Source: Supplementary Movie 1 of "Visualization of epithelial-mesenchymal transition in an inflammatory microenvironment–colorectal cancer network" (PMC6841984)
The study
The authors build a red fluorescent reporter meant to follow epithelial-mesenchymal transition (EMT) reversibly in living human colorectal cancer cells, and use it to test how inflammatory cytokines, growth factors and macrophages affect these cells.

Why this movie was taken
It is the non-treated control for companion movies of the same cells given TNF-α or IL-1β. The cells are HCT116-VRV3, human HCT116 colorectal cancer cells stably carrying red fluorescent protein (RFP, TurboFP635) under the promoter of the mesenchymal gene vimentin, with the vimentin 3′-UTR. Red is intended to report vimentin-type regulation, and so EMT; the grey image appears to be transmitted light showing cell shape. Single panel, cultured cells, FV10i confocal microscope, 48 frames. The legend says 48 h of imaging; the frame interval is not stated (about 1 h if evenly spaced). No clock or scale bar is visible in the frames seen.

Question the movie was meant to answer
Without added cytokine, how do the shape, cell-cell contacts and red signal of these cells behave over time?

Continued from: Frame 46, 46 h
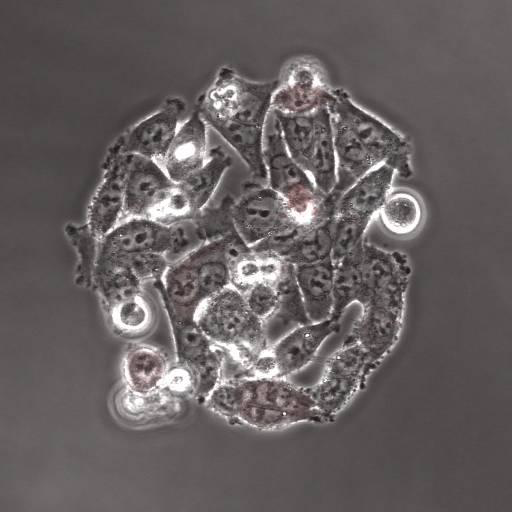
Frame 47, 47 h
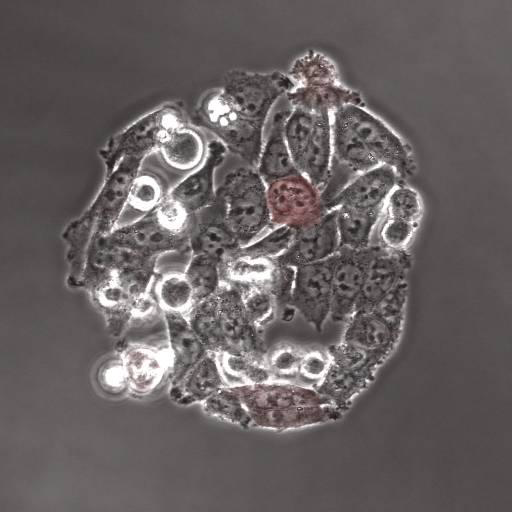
The island is in a third mitotic burst, about 17 h after the second began. Three cells divide within the hour: the right-flank sphere becomes two round cells, the left-edge sphere becomes two smaller cells already flattening, and the spindle beside the lower gap is replaced by a round pair. That spindle's retraction probably enlarges the gap. More cells round in the upper-left lobe, loosening its contacts.

The central RFP patch resolves into a broad polygon, now the brightest cell in the island. Its summed signal rises about fivefold in an hour, too fast for synthesis alone, so much of this is return to the focal plane. Its peak, however, is also about 1.7 times that of the oval at 43 h, and compaction cannot strengthen a spread cell, so some reporter accumulation is probable. Its neighbours still surround it, so EMT is not shown, and without a visible sister its earlier mitosis remains unproven. The flat lower-edge pair again about doubles its total RFP as it spreads. At the upper edge, two ruffled RFP-positive lobes spread together, supporting division there.

The weakly RFP-positive left-central cell probably rounds into a sphere without visible RFP, so rounding can also move the reporter out of the focal plane.

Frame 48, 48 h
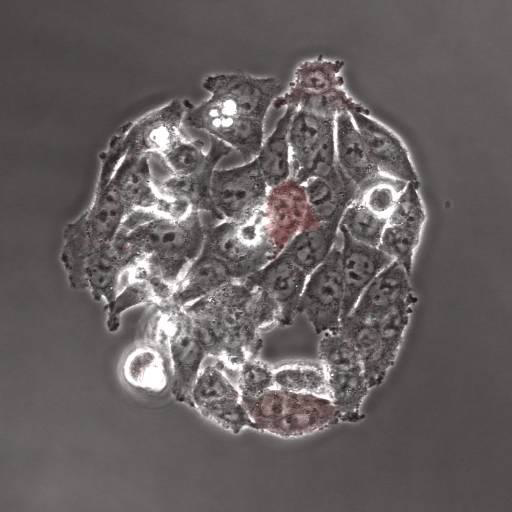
The island is closing up again as its third mitotic burst gives way to respreading. The right-flank pair flattens within an hour into two cells with clear nuclei, and the pair beside the lower gap broadens to narrow that opening, supporting both divisions. Most spheres in the left half disappear and flatter cells fill their sites, probably including new daughters, though cleavage was not caught. A cell beside the right-flank pair newly rounds, so some cells are still entering mitosis. At the upper-left edge, the refractile globules stay clustered on a flat, nucleated cell, so they are probably the remains of a dead cell, perhaps being engulfed.

The central RFP cell elongates, with a ragged lower end and a side extension, yet neighbours still surround it and its signal is unchanged from an hour before. RFP also holds at the upper tip and lower edge. The lower-left RFP-bearing cell stays round with little visible contact, so poor adhesion or declining viability is likelier than migration.

Over 48 h, roughly ten cells have become several dozen within one cohesive island whose area has grown about fivefold. Without added cytokine, shape and contacts change continually. RFP ends up to about three times brighter in the brightest cell than in any attached cell at the start, but it remains confined to a few cells, and neither general reporter induction nor sustained scattering appears.

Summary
HCT116 cells grow as a cohesive epithelial island, where division, crawling and contractile tension constantly remodel shape and contacts. RFP reports vimentin-type regulation with a lag. Roughly ten cells at 0 h became several dozen by 48 h, and the island's area grew about fivefold, through three mitotic bursts, at about 7–10, 26–29 and from about 43 h. Rounding cells let go of neighbours and matrix, and respreading daughters often closed the gaps. The island loosened into lobes, partly reconnected by 20–23 h, tore open on its right at 36–38 h and largely closed again by 48 h. Cells stretched between separating contacts became spindles, then usually shortened or recoiled within hours (14–15, 30–31, 40–41 h). One two-nucleus spindle, probably a sister pair, lost its anchor at 43 h, stood free at 44 h and had rejoined by 45 h. RFP was weak and patchy throughout. It rose modestly in one upper cell at 6–8 h, faded almost to background by 20–22 h, and rose again in a few cells from about 33 h: a lower-left cell brightened 1.7-fold between 38 and 43 h before it was lost from view, and cells at the centre, lower edge and upper tip brightened by 48 h. Most cells stayed near background.

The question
The movie answers this well for shape and contacts: without added cytokine, cells round, divide, stretch and respread, yet remain mainly one island (0, 23, 34 and 48 h), and the brief separation at 43–45 h was not sustained scattering. RFP does not rise generally. Visible signal covers about 3% of the cell area at 48 h, against about half in the companion TNF-α movie at 48 h and IL-1β movie at 40 h, where cells also break into separate, elongated groups. This comparison assumes equal display settings, and the TNF-α cells already started brighter. A few control cells nevertheless gain RFP while spread; the brightest at 48 h is about three times any attached cell at 0 h. Compaction cannot explain that, so local reporter accumulation is likely, although focus changes account for some hourly jumps. Junction proteins and vimentin are unlabelled, so low-level or partial EMT in single cells cannot be excluded. One island shows no variation between replicates.

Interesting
Reporter activity may fluctuate within lineages. RFP persisted through probable divisions early on, faded over about 10 h, then reappeared in single cells and adjacent pairs beside dim neighbours (33, 43, 46–48 h). Fading fits dilution by growth of a stable protein with little new synthesis; reappearance suggests the promoter can switch on again without cytokine. I am confident of the heterogeneity and late local rise, but less so of inheritance. Lineage tracking with a constitutive second fluorophore and endogenous vimentin staining would test it.

Division may be what opens the island. Gaps often appeared beside rounding cells (36, 42, 45–47 h), suggesting mitotic retraction transiently breaks contacts. In other epithelia the picture is mixed: a fly pseudostratified epithelium lowers E-cadherin as cells round, whereas some cultured mammalian epithelial cells keep their junctions (PMC7132200). I am moderately confident of the association, but cause is unproven. Labelled E-cadherin, traction measurements and cell-cycle arrest would test it.

Some cells stayed round far longer than ordinary mitosis, and a few probably died. Two lower-left spheres, probably sisters, rounded at 25–27 h and remained undivided for at least 9 h; one became granular from about 31 h and later probably shrank to a dense body. An upper-edge body, round and dense for hours, broke into refractile globules at 46–48 h. Mitotic arrest, poor attachment or decline could explain this. I am confident of the duration but not the cause. H2B and caspase reporters would separate these.

